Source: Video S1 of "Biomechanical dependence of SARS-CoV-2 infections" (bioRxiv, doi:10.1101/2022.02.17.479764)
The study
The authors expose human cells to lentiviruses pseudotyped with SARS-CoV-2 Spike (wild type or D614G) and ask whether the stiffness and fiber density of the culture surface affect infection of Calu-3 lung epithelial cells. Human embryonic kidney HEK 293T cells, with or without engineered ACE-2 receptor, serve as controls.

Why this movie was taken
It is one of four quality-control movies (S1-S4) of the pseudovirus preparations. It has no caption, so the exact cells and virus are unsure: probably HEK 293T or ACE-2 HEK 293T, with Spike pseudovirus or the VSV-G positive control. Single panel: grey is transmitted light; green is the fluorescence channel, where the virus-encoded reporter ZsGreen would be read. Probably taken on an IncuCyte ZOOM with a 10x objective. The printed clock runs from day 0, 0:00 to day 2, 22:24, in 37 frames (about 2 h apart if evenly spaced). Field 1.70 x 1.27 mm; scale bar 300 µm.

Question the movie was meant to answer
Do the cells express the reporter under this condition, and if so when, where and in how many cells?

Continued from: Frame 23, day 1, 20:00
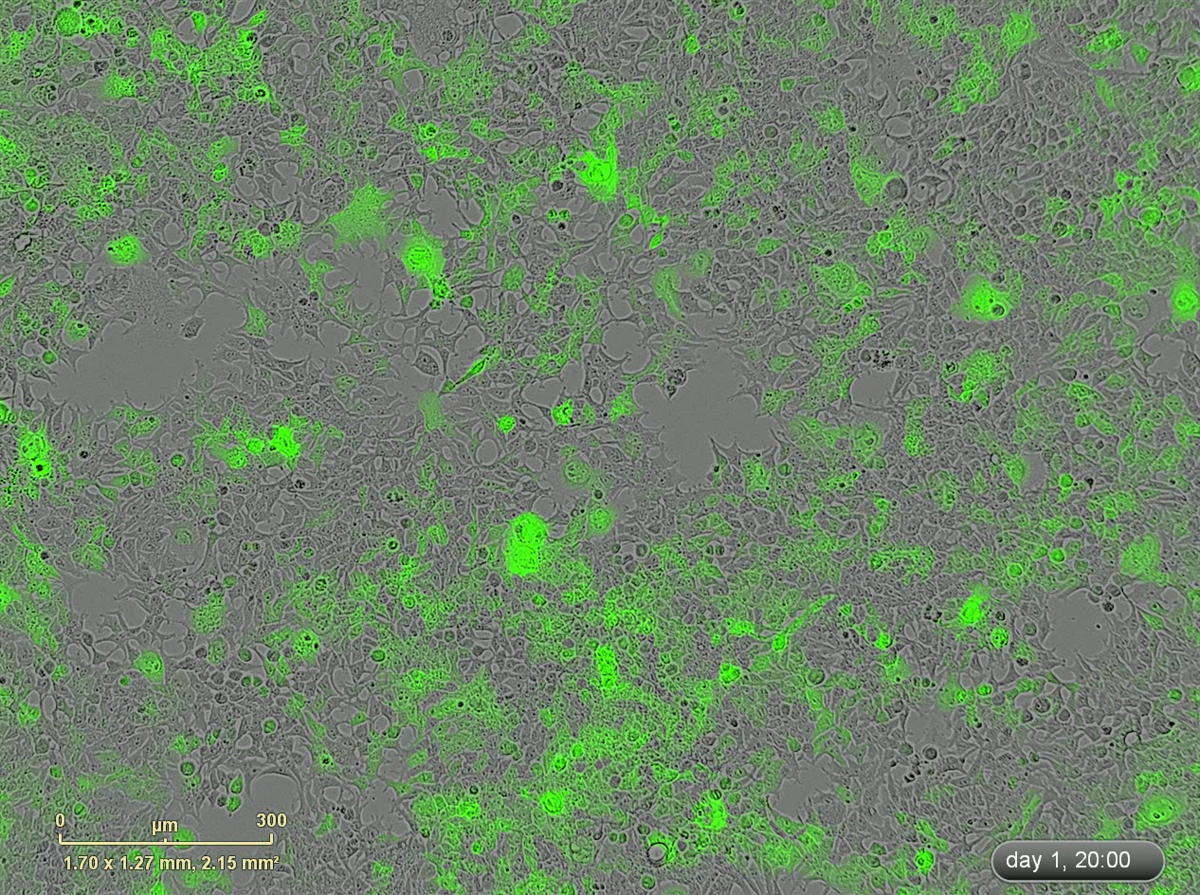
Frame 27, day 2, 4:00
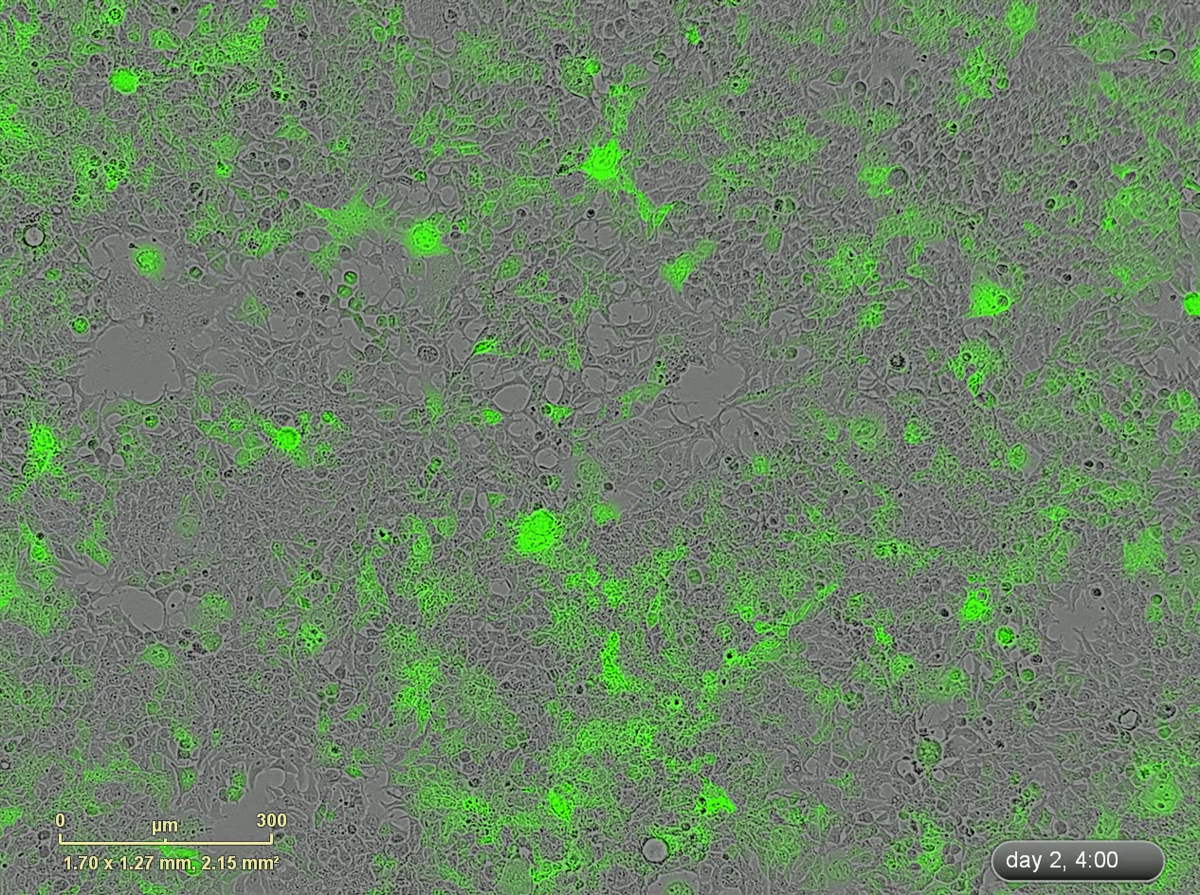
The culture is now mainly closing over its remaining surface. ZsGreen peaks at about 46 h, then eases back by roughly 15% to a level that holds from 50 to 52 h. The positive area shrinks with it as weak cells drop below view. The second heavily positive culture falls too after 48 h, so a shared biological or display cause is more likely than local loss of infected cells.

From 44 to 52 h, cells below the central gap send long protrusions across its lower arm and then fill in behind them, leaving a smaller opening; the left-hand gap also shrinks. Migration and spreading probably do this, with division supplying cells. Positive patches stay in much the same places and dark areas persist between them, as expected if positive cells leave the gene to daughters without infecting neighbours.

The upper-left cell that blebbed at 44 h is one wide, dim sheet by 46 h, so it survived, possibly after failed division. One broad positive cell upper right of the central gap rounds and brightens at 50 h, then is flat and dim by 52 h; shape alone can alter signal within 2 h. Below the central gap, the compact cell touching the most intense one is sharply rimmed at 46-48 h, and by 52 h the pair looks like a single rounded mass; overlap, engulfment or fusion are possible. At the gap's edge, a dark cell breaks into granules, probably dying.

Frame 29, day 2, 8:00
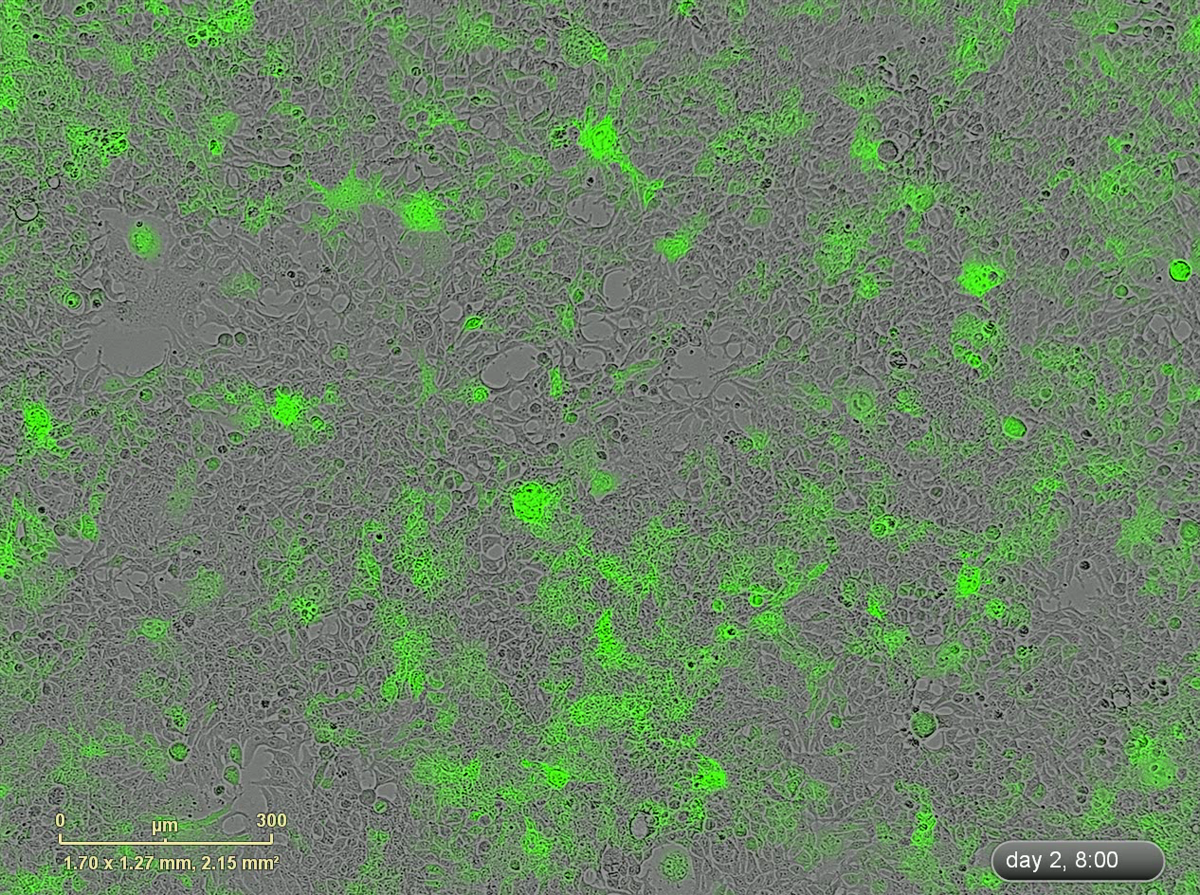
The culture keeps sealing its remaining surface while reporter output stays on a plateau. By 56 h the central opening is narrower and partly bridged by thin arms, the left-hand gap is smaller and the small gap below it is almost covered, probably by cells spreading and crawling in. Closure is not uniform: left of the central opening, a hole widens by 54 h and joins its neighbour by 56 h, as a cell between them rounds up and its bridge retracts or breaks under tension.

Positive patches keep their places, with no new wave of ZsGreen in dark areas, again fitting inheritance rather than spread.

Individual positive cells mostly change shape. An intense cell with arms, below the left-hand gap, is round and sharply outlined at 54 h and widely spread again by 56 h, still bright. This fits passage through mitosis, though I cannot resolve daughters, and temporary retraction is possible. An intense cell near the upper left, compact at 50-52 h, flattens into a broad, dim patch by 54 h. It stays attached in place, so spreading explains the dimming better than lysis. The large, intense mass below the central gap stays attached, so strong expression is not quickly lethal there.

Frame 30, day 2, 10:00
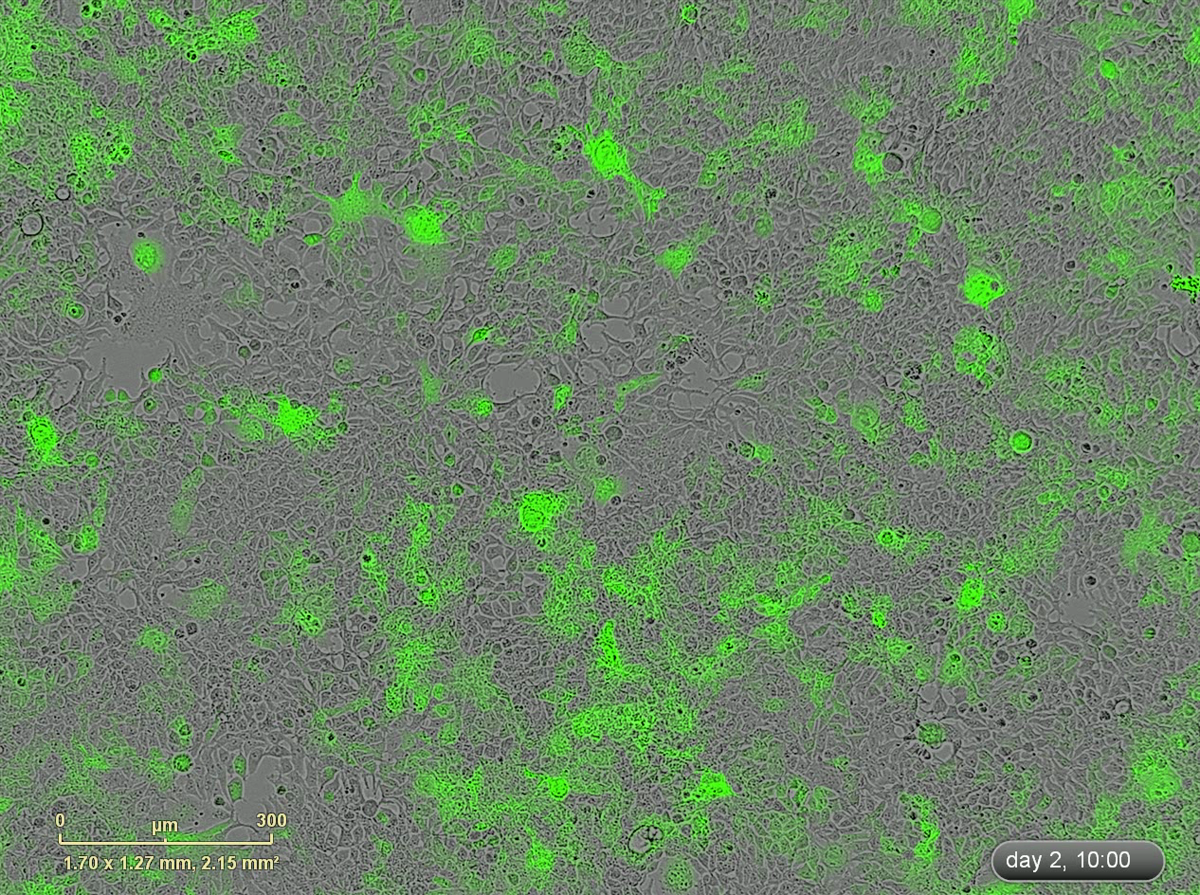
Positive cells gain a little ZsGreen while individual cells keep changing shape. Signal across the central field is about 8% higher than at 56 h, mostly by brightening of existing patches. The second heavily positive culture gains a little too, and outlines are no crisper, so slow reporter accumulation or thicker packing fits better than focus. Dark areas persist, again giving no sign of viral spread.

Right of the central gap, an oval positive cell has become round and sharply rimmed, perhaps entering mitosis; its rounding would concentrate reporter without new synthesis. The rounded positive cell at the right edge becomes irregular and breaks into bright lobes, which could be the blebbing that follows mitosis, as in the broad cell at 34 h, or lysis. Nearby, the compact bright cells against a broad positive one are no longer distinct, and it now looks like one mass riddled with dark holes. Overlap, vacuolation or fusion are possible.

Closure has slowed: thin arms still cross the central opening without sealing it. Granular remains persist at its edge, and a positive cell above now contains dark granules and may be dying, but such cases remain few.

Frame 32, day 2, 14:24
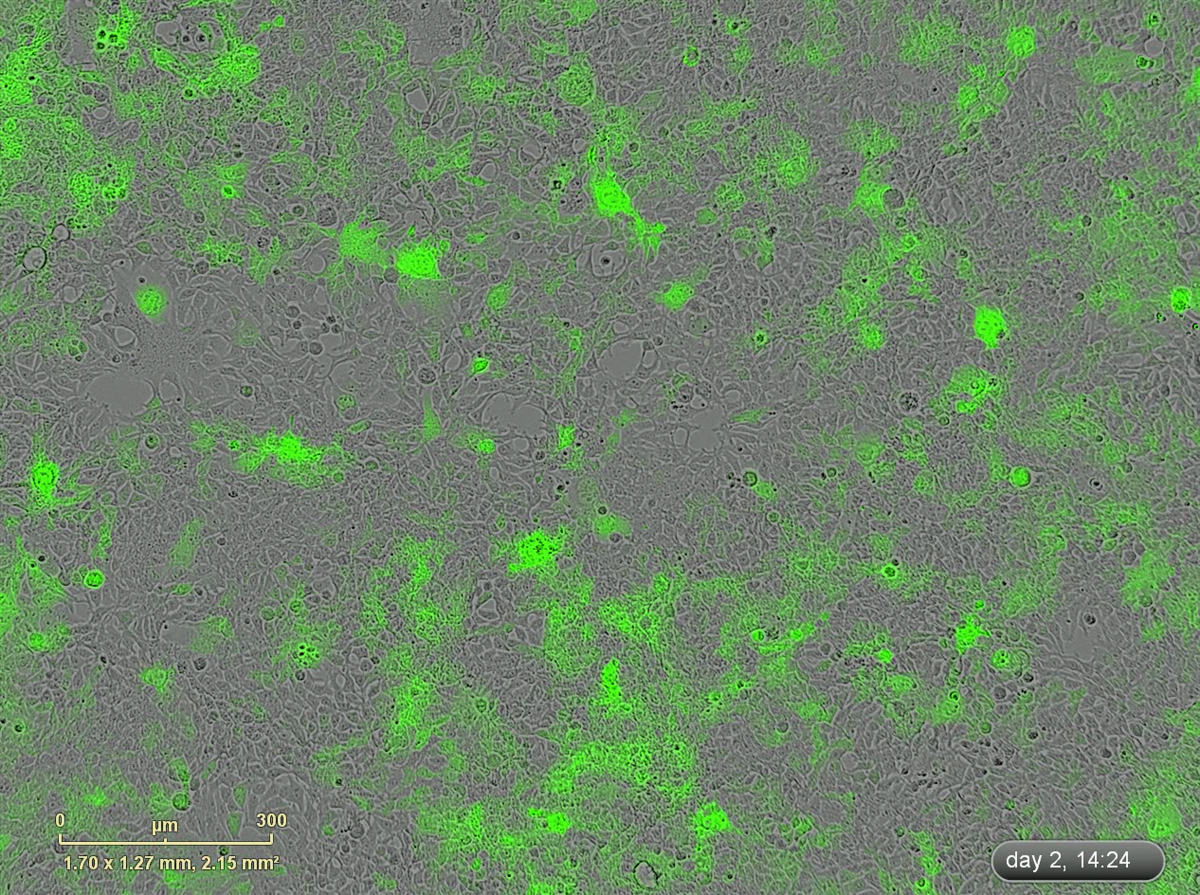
The culture remains at its ZsGreen plateau, with positive patches and dark areas keeping their places, so there is still no sign of viral spread. Slightly softer patches at 62 h could be focus.

The large, intense mass below the central openings becomes a knobbly cluster with dark pits by 60 h, then a flatter, spiky body by 62 h, still attached and bright. This resembles the earlier blebbing and respreading, but dark granules remain inside, so vacuolation or early death is possible. The sharply rimmed positive cell to the right stays round for over 4 h, making ordinary mitosis, my earlier suggestion, unlikely; arrest, poor attachment or slow death fit better. The fragmented-looking right-edge cell is probably now compact and bright again, which argues against lysis.

Cells cover the lower-left gap and narrow the left-hand one, yet one central opening widens, probably as neighbours pull on thin bridges. Several small, dark round cells gather nearby without visible ZsGreen, perhaps dying or detached.

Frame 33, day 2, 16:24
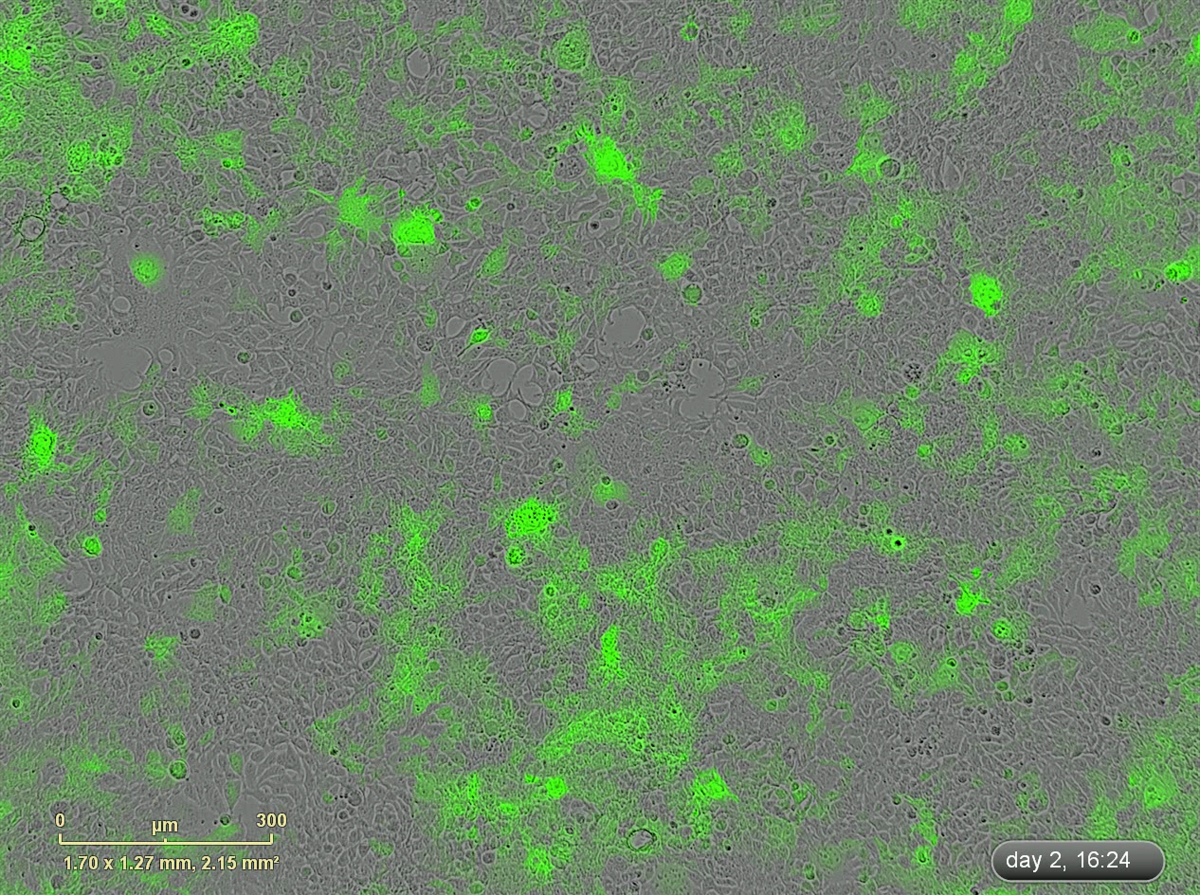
The culture holds its ZsGreen plateau: the same patches stay positive between the same dark areas, so there is again no sign of viral spread. What changes is mostly cell shape. Several positive cells round up, including one beneath the intense mass and one near the paired intense cells. They are probably entering mitosis, although the first could be a piece shed from the mass.

The sharply rimmed cell right of the central openings loses its round outline, leaving a mottled patch. It may have respread, divided or died, so lasting arrest, which I raised earlier, now looks less likely. The compact right-edge cell is irregular again, as if cycling between rounding and spreading.

The large, intense mass draws in its spikes and its dark pits become clearer. It stays attached and bright, so its membrane is probably largely intact; vacuolation or stress is plausible.

A thin cell strand now divides one central opening without sealing it, and closure elsewhere has nearly stalled.

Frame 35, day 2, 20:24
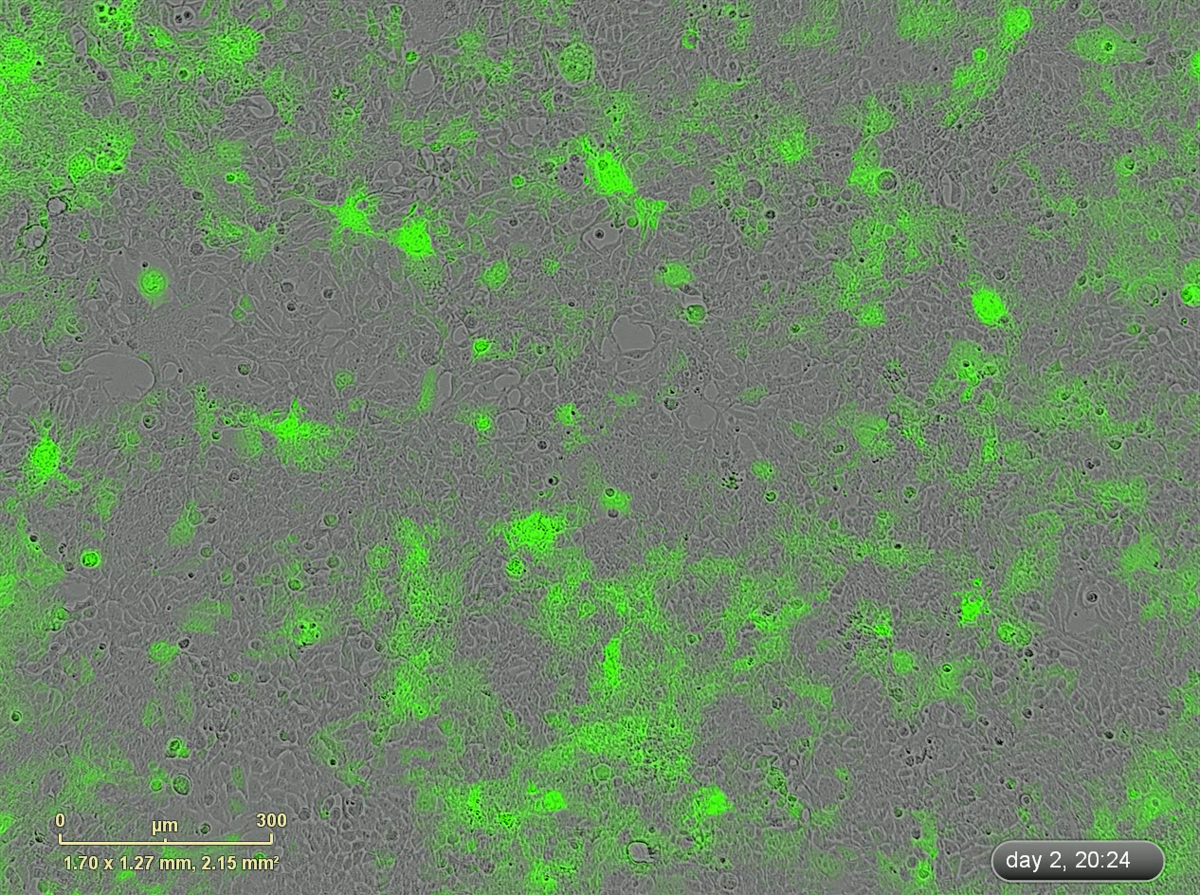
The culture keeps its ZsGreen plateau over these 4 h. Positive patches and dark areas stay in place, so the pattern still fits inheritance rather than spread. Closure, which had nearly stalled, resumes locally: cells cover much of the strand-divided central opening and shrink the one that held granular remains, while the upper opening and the left-hand gap persist.

The large, intense mass spreads again into a flatter, spiky body with less distinct pits. This reversibility argues for cytoskeletal remodelling or transient stress over steady decline to death. The round positive cell beneath it has stayed round for 4 h, making ordinary mitosis, my earlier suggestion, unlikely; a delayed division, poor attachment or a shed piece fits better. The round cell near the intense pair loses its bright, compact form by 66 h, consistent with mitotic exit.

The left cell of that pair contracts around its arms and brightens, probably by concentrating its reporter. Lower right, a small bright cell with a dark centre loses its signal within 2 h, perhaps through lysis or detachment.

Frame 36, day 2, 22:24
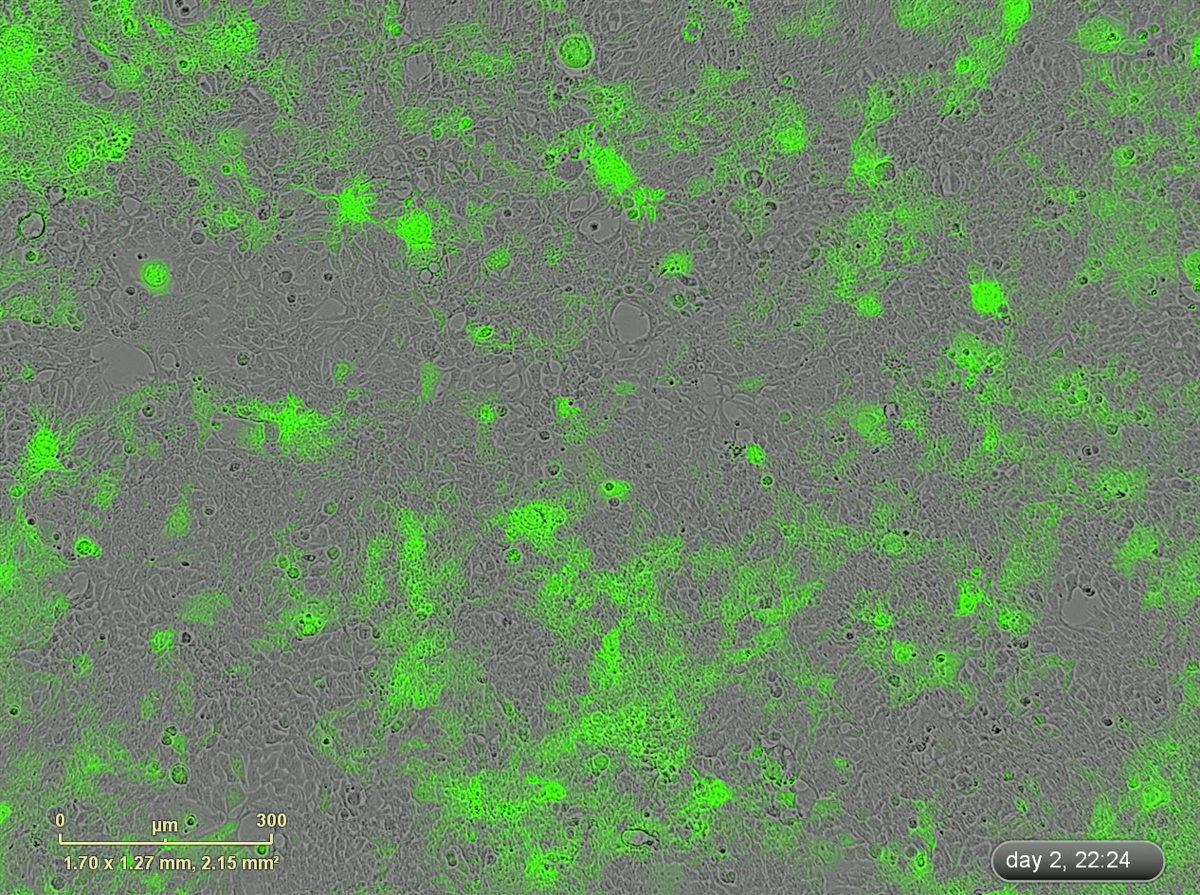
The culture ends the recording with its positive cells still gaining ZsGreen. The same patches are positive and dark areas remain between them, so there is no new wave of infection, but signal across the central field is about a tenth higher than at 68 h and a fifth higher than at 54 h. The second heavily positive culture climbs as well. Outlines are a little crisper than at 68 h but no crisper than at 66 h, when the signal was lower, so focus is unlikely to be the whole cause; continued synthesis or thicker, more crowded patches are probable.

Individual cells keep remodelling. Near the top, a mottled, spread positive cell becomes round and sharply rimmed, perhaps entering mitosis. At the left edge, an intense cell keeps its radiating protrusions. Beside granular remains, a dim positive cell becomes compact and bright, probably by concentrating its reporter. The large, intense mass stays attached and bright. The round body beneath it shrinks, so a shed piece or dying cell now looks likelier than delayed division.

Cells narrow the opening right of centre, while the upper one stays open with a smooth, rounded rim, so crawling and tension probably still compete.

Overall, gene delivery succeeded in many but not all cells, detectable from about 8-10 h and widespread by 26 h. The early, dense pattern resembles the study's other heavily positive culture and not its sparsely positive one, so the VSV-G control is the likelier entry route, though the movie carries no label to confirm it.

